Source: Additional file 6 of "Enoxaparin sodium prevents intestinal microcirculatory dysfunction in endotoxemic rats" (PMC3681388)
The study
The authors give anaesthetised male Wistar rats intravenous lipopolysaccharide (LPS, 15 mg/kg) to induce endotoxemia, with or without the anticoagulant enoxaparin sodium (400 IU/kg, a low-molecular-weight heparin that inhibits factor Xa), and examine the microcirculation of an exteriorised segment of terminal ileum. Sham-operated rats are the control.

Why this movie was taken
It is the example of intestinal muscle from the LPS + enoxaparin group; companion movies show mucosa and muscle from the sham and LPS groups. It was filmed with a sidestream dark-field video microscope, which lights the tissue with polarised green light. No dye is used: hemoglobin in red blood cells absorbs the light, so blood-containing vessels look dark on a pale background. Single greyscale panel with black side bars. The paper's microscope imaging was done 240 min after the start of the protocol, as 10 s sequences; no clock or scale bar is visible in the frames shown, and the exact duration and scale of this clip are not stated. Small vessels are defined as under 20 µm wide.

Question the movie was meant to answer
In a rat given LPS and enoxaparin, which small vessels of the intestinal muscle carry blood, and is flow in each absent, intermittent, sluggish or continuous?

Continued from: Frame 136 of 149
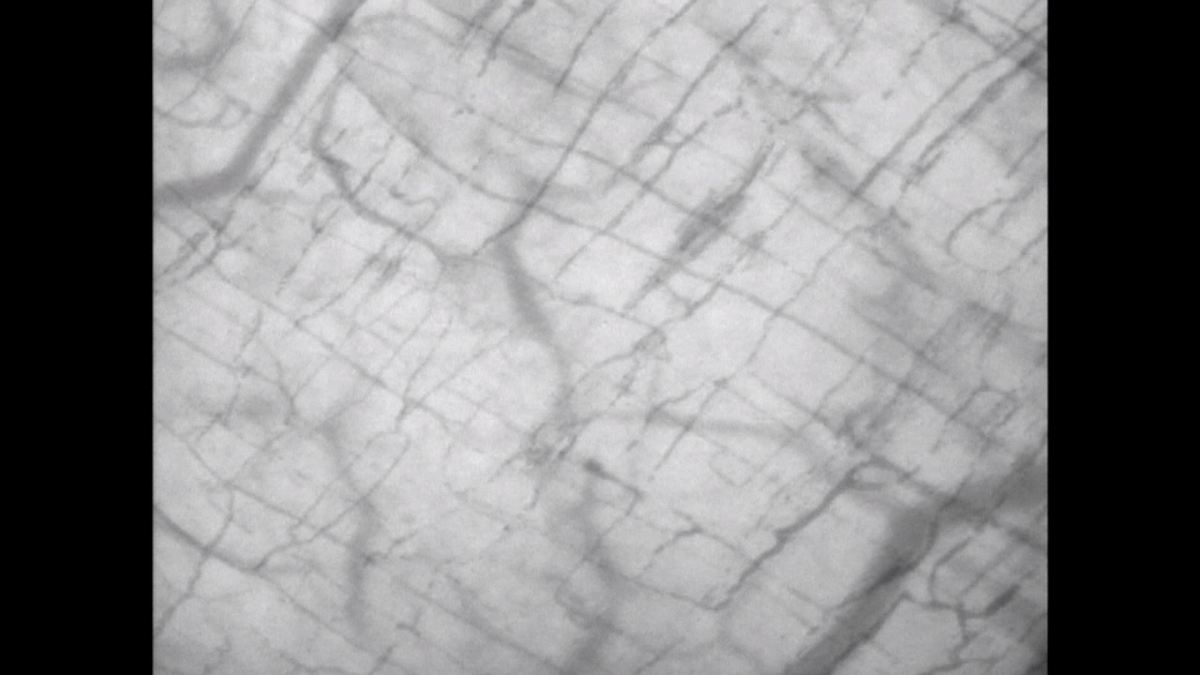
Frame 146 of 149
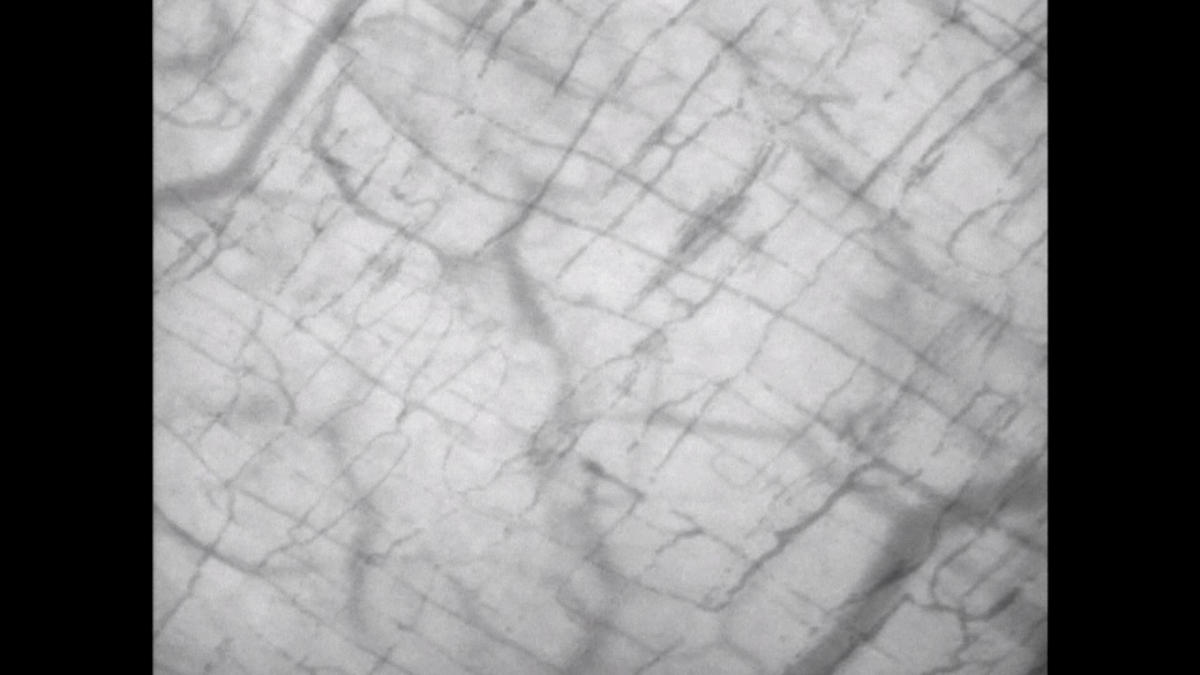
The small loop below the blurred crosswise trunk is losing red cells while flow through it continues. A plasma-rich stretch moves down the straight capillary that feeds it, the segment next to the loop becomes clearly paler, and the loop itself begins to thin. The loop was already carrying red cells before this interval, so its outline is not newly recruited, and the advancing gap gives its fading a cause: fewer red cells arriving, at about 0.6 width per frame.

Elsewhere, the C-shaped capillary and its sister branch keep moving, at about 0.7 and 0.5 width per frame, and the stepped capillary beyond the spindle remains several times slower.

The spindle's upper end still shows parallel strands lying along the fibres, and nothing moves or spreads there, which favours clustered vessels over fresh bleeding. The absence of movement also means those vessels may hold stopped blood. The vessels with fixed patterns have not restarted, and the main branches keep their width.

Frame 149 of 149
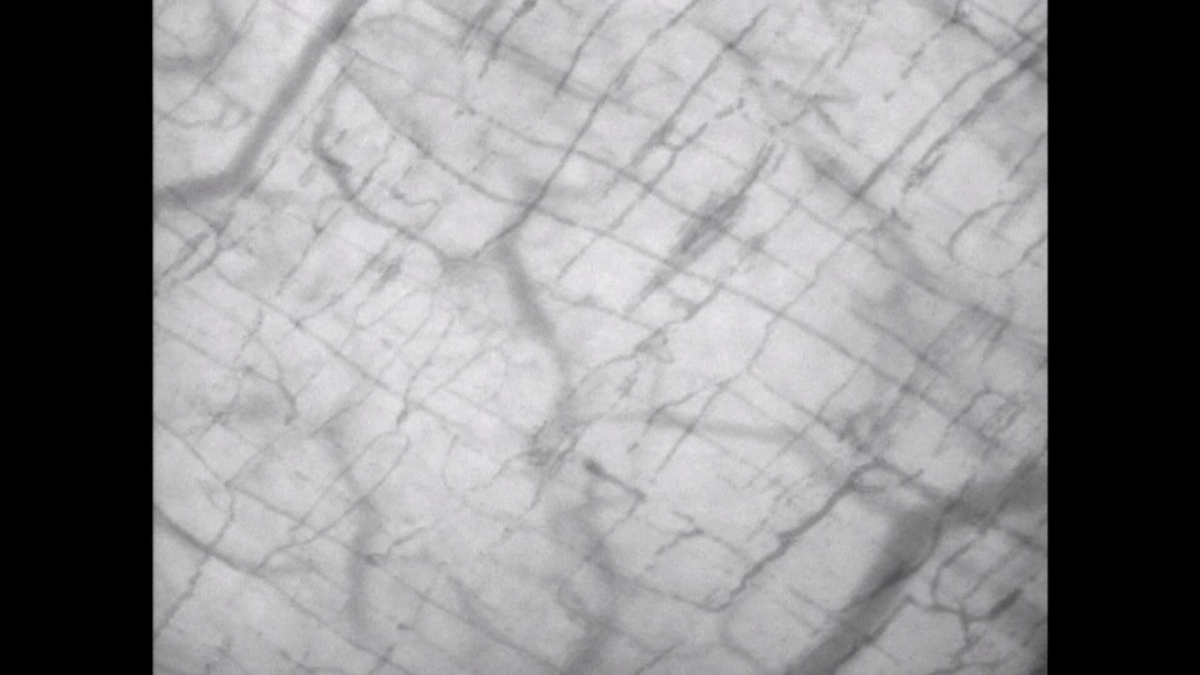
The small loop below the blurred crosswise trunk stays pale, as the plasma-rich stretch carried in by its feeding capillary occupies it. The loop has not lost its blood supply: the same feeder has brought moving red cells and gaps to it through the preceding frames. Its fading is a fall in local hematocrit, not a capillary shutting down. The Y-shaped capillary nearby stays dark because its contents show no displacement, so it probably holds a stopped or extremely slow column.

Three frames are too few to detect a change of flow class, but nothing breaks the established pattern. Red cells still move in the C-shaped capillary and its partners, while the beaded link, the dotted free end and the spindle keep their fixed marks.

The clip therefore ends with perfusion preserved in many capillaries of this LPS + enoxaparin muscle and apparently absent in others. Microvascular failure after endotoxin is typically patchy in this way, with stopped capillaries beside flowing ones (PMC3224481). Enoxaparin's contribution needs the comparison groups.

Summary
The ileal muscle receives oxygen through capillaries running along its two crossed smooth-muscle layers, made visible by red-cell hemoglobin. In endotoxemia generally, fibrin, adherent leukocytes and platelets, stiff red cells and lost arteriolar control can stop such capillaries; enoxaparin limits thrombin generation.

From frame 1 to 149 (no clock is shown), perfusion was patchy but stable. In many fine capillaries red-cell groups and plasma gaps travelled in a constant direction, at roughly 0.15 to 2 visible capillary widths per frame. Many darker, sharply outlined vessels, including the beaded link, the dotted free end and the spindle, kept fixed patterns. At one bifurcation, a C-shaped capillary slowed near frame 84 and sped up by frame 126, while its sister branch did roughly the reverse. A plasma gap travelling down a feeder faded the small loop near frame 146. Main vessels kept their width, and the muscle only drifted slightly.

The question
Largely answered. Red cells could be followed along about a third of the traced vessel length, more often in one fibre direction (about two-thirds) than in the other (about a fifth). Flow was continuous in the C-shaped capillary and its partners in every interval, and sluggish but continuous in the stepped capillary beyond the spindle. No followed capillary clearly started, stopped or reversed. The beaded link and dotted free end probably have absent flow. Other fixed dark vessels are probably stopped or very slow, but dense uniform columns, or cells passing too fast for the frame rate, could hide flow. Vessels holding only plasma are invisible. Consensus scoring asks for at least 20 s (PMC2556744), longer than the 10 s sequences described, so slow intermittency could be missed.

Frame-to-frame flicker clearly above that of the surrounding tissue marked about 43% of traced vessel length here, about 15% in the LPS muscle clip and about 89% in the sham clip, where tissue motion adds flicker and most cells pass too fast to follow. In the LPS clip almost no red cells could be followed. This ordering fits partial preservation of flow with enoxaparin, but one clip per group, with different fields and focus, cannot prove it.

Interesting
First, the two daughters of one bifurcation trade flow. Shifting red-cell content may change their resistance, or tone may change upstream or downstream; no vessel visibly changes width. I am confident of the trade, not its cause. Tracking labelled cells while imaging arteriolar tone would decide.

Second, stopped and flowing capillaries lie side by side, and one fibre direction seems more affected. The layers may differ in supply or susceptibility, or simply in how well cells can be seen. Confidence is low. A focal series with fluorescent plasma, and fibrin, platelet and leukocyte labels, would separate plugs from optical limits. Any benefit need not come from thrombin: in other endotoxemia work the thrombin inhibitor hirudin did not restore microvascular flow (PMC3224481).

Third, the spindle lies along the fibres, ends in parallel strands and never moves or spreads. It is probably clustered vessels holding stopped blood; a small old bleed remains possible. I am fairly confident that it is not actively bleeding. A plasma tracer, then histology, would decide.

